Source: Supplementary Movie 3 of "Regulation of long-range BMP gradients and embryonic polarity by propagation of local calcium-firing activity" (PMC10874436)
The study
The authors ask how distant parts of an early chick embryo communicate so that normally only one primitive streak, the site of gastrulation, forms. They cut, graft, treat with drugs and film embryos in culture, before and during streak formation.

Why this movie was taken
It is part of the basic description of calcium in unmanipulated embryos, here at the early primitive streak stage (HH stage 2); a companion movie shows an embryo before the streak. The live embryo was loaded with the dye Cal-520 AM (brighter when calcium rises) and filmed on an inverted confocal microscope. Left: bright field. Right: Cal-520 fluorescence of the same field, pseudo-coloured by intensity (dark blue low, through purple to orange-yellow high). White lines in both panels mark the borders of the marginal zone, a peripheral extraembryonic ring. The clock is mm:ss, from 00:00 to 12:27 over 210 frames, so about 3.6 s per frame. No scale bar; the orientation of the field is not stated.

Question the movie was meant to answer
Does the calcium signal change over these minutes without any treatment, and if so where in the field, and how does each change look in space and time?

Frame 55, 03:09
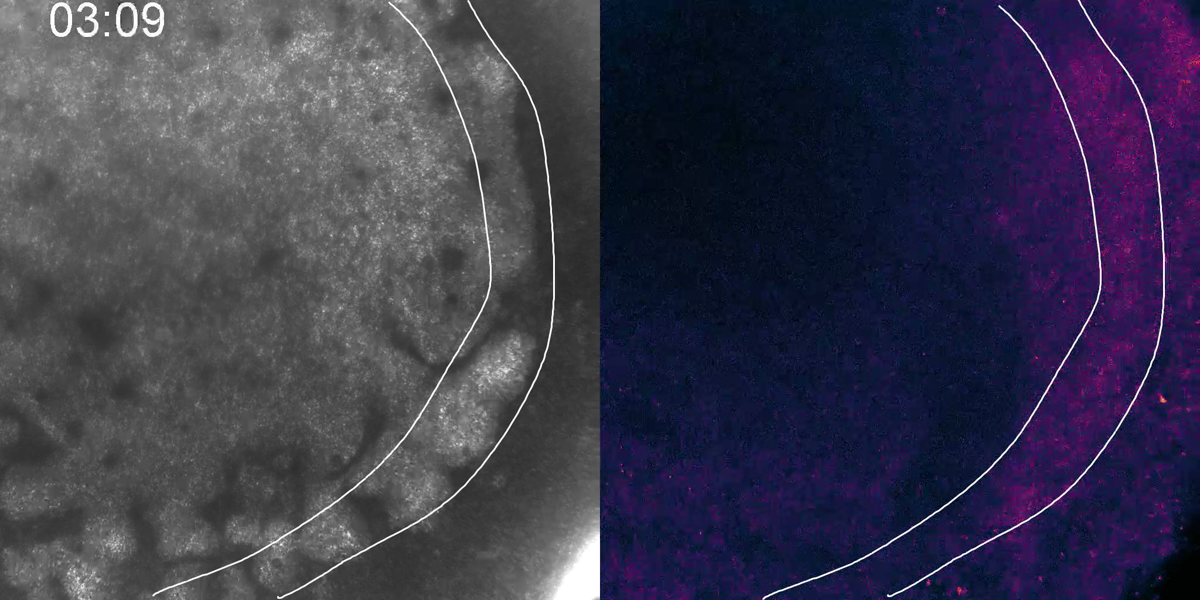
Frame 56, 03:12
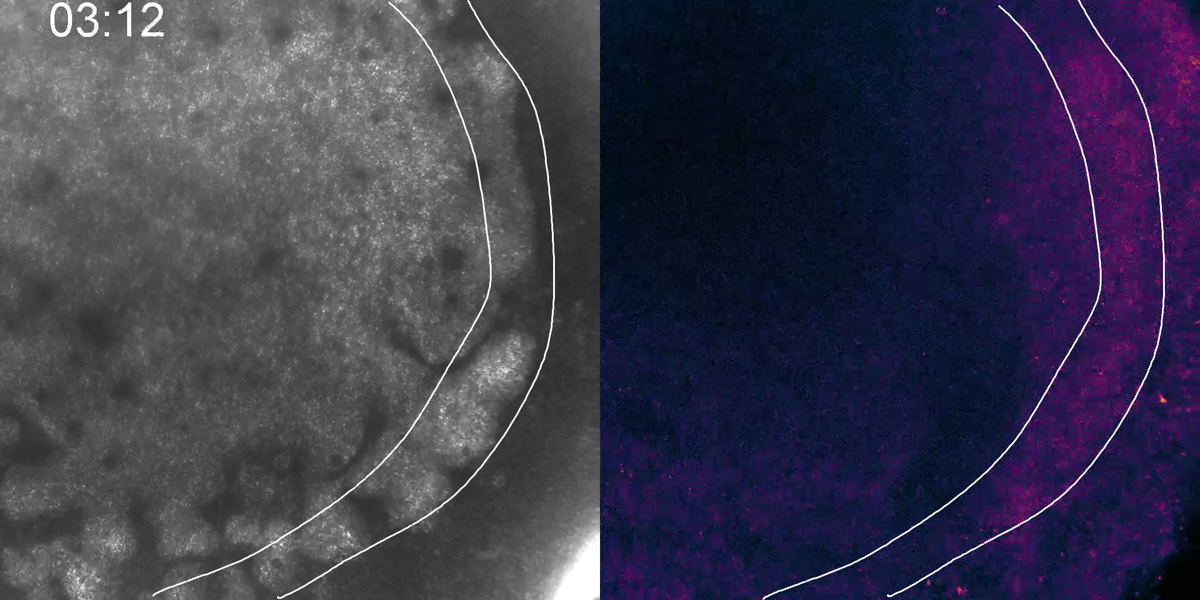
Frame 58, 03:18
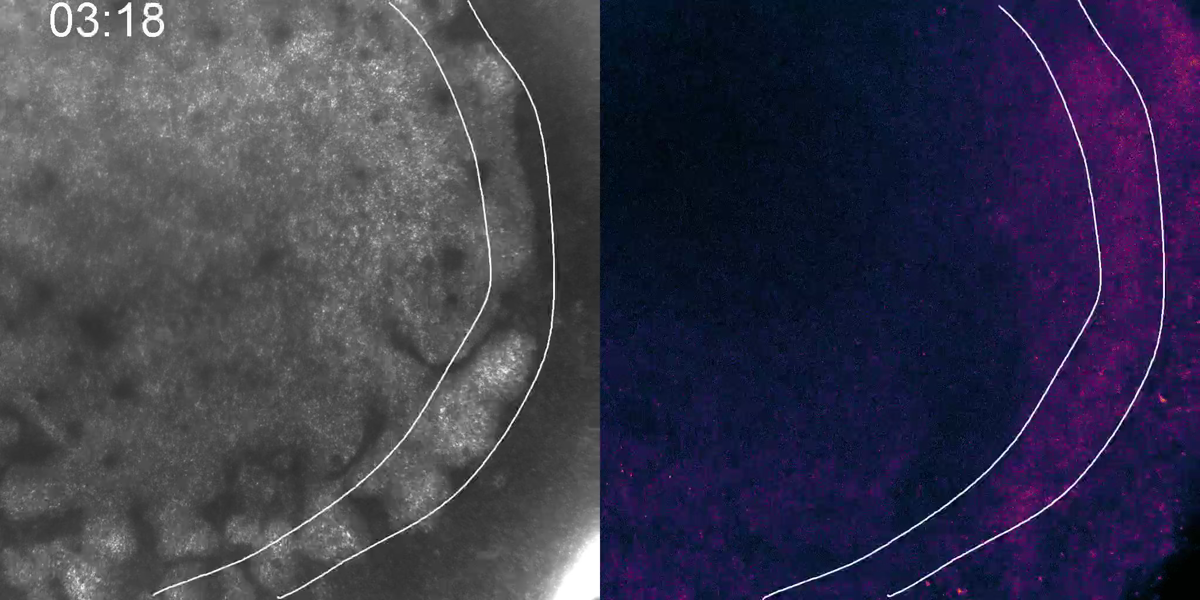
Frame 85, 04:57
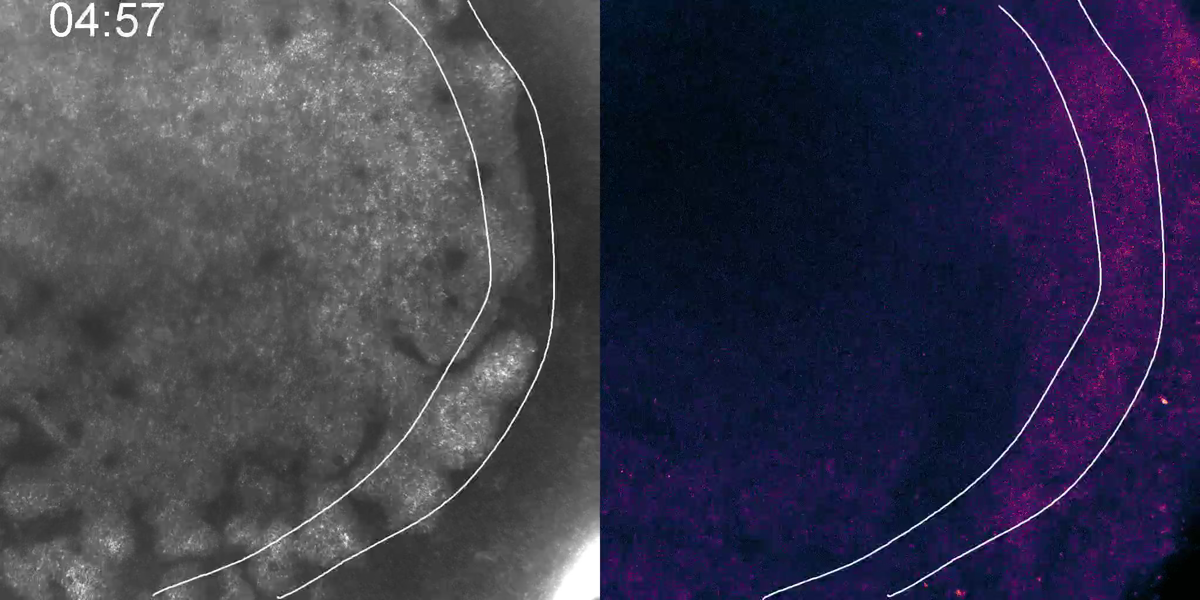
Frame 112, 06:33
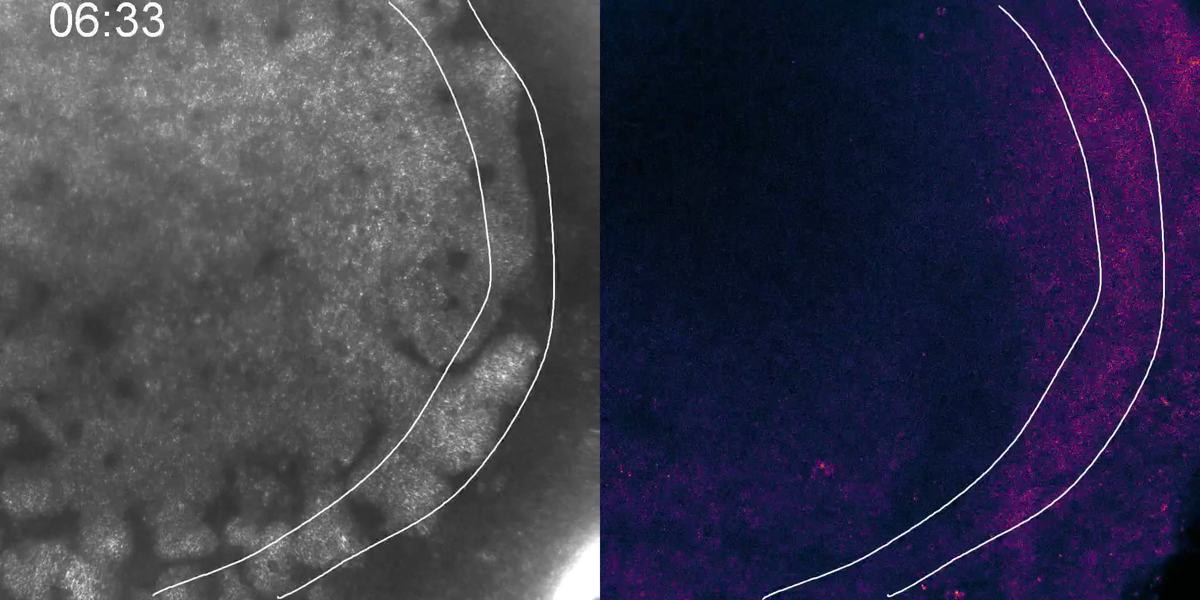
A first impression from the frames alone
Untreated tissue fires about forty brief, compact Cal-520 transients, most densely in the marginal zone, and none becomes a wave. Seen: clusters appear within about one frame, fade in place within about 15 s, and do not light the tissue between them (good examples at 04:30, 06:18, 06:33, 09:12, 11:42 and 12:27). My count gives the ring roughly four times more events per area than the pellucida. Known from other epithelia: IP3-receptor release with limited gap-junction spread can give small clusters of this kind. Inference: the marginal zone may be an excitable tissue held below the threshold for propagation. If so, any long-range message would have to lie in event rate or in rare larger events rather than in ordinary waves. Higher dye signal in the ring could also make events easier to detect there.

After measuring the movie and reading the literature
Brief calcium flashes in chick ring, no wave
In one untreated early-streak chick embryo, small groups of cells flash with calcium for seconds without a travelling tissue-wide wave, about as often in the bright strip just inside the marginal zone as in the zone itself, so the zone's excess may partly reflect brightness.

What cannot be settled comes first. No drug, membrane label or faster film is available for this embryo, so release mechanism, cells per flash and any excitability threshold are untested. The test for neighbour-to-neighbour relay is nearly blind below about 90 um: planted relays over 50 and 70 um were counted as two events in 1% and 15% of cases.

The flashes are real. In one embryo, 83 rises stand against 10 equally large falls; 67 remain after cleaning. At a stricter threshold the ring's control is poorer, 23 against 7. Of the 67, 49 peak in their first frame and the median patch is about 46 um after correction, wider than one cell. Forty was an undercount.

None of the 67 becomes a tissue-wide front. 'None spreads' is too strong: at least two move by roughly 80 to 145 um. Pairs separated by one to three frames are not in excess within 90 or 150 um, but within 200 um there are seven against 3.3 expected (p=0.049, uncorrected). Short relay therefore remains open.

The ring has 5.7 times the event density of the pellucida side, near the reader's fourfold. In tissue at or above 100 brightness units the ratio is 0.96 (0.50-1.86), from 23 and 19 events. Against this, dF/F thresholds still give 1.6 to 2.4, and a cut-off of 80 gives 2.34 (1.14-5.1) for interior pellucida alone. The strip just inside the ring is as active as the ring at every cut-off, 0.6 to 1.3. Planted events of equal dF/F were recovered in 100% of ring and 33% of pellucida trials. Part of the excess is thus probably detection or focus; the rest may be a zone wider than the drawn lines. Ring exceeds opaca about twofold.

Movie 2, before the streak, has 11 rises against 1 fall, longer and near single-cell size. With one embryo per stage this is a lead, consistent with the paper.

The source paper already reports spontaneous spikes, marginal-zone strength and activity as the cue, and its reviewer reply denies a single wavefront. It also describes waves over 200 um here, illustrated in Supplementary Fig. 4 by arrows between discrete flashes. Its gap-junction drug shortened tracks but did not significantly cut their number. Fly work opened here already models transients below a wave threshold. What is left as new is a cut-off-dependent brightness comparison in one embryo.

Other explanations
1) Brightness, focus, dye loading or codec explains part of the ring excess: 0.65; explains all of it: 0.35. For: matched ratio 0.96 at >=100; ring v fringe 0.6-1.3; planted-event recovery 33% v 100%. Against: dF/F ratios stay 1.6-2.4; at cut-off >=80 the interior ratio is 2.34 with CI above 1; few interior events; brightness may be biology; the paper reports more active cells in MZ and 1.3-fold amplitude posteriorly (n=3). 
2) Activity zone is real but wider than the drawn ring, including the strip inside it: 0.4 (overlaps rival 1; not separable here). 
3) Fast fronts inside a flash, hidden by 3.6 s sampling: 0.5. Tissue-wide fronts: <0.1. 
4) Short relays between neighbouring patches, as the paper's tracks: 0.4. Test nearly blind below ~90 um; borderline excess at <200 um; 2 events visibly move. 
5) Noise or codec for the bulk: <0.05; up to 10 of 83 may be false, more in the ring at stricter thresholds. 
6) Division or dying cells: 0.1, untested.

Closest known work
PMC10874436 (opened; source): same embryo, spikes, MZ strength, no single wavefront, activity as message; differs in claiming >200 um waves at this stage. PMC5317010 (opened): fly discs with local spikes in neighbouring cells at random sites v tissue waves needing IP3R, SOCE and gap junctions. PMC8601605 (opened): spikes, intercellular transients and waves as classes, with most cells below a Hopf threshold for transients; nearest to the reader's mechanism, but fly. PMC3467228: search abstract only. Left as new: only the brightness-matched comparison in this one embryo.

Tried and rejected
Local z-score detector: fooled by near-zero codec noise (149 rises/110 falls in pellucida). First pair test (8 v 1.1 pairs): close pairs were same-frame fragments. Onset-lag test rejected as proof of independence: it misses frames 77/78 (joint onset) and merges relays under ~90 um. I therefore drop my earlier idea that long tracks are chance chains. Recurrent opaca site, blinking every ~36-86 s: one site, removed. First Movie 2 pass at unmatched scale repeated. Centroid drift of 123 um not taken as movement.

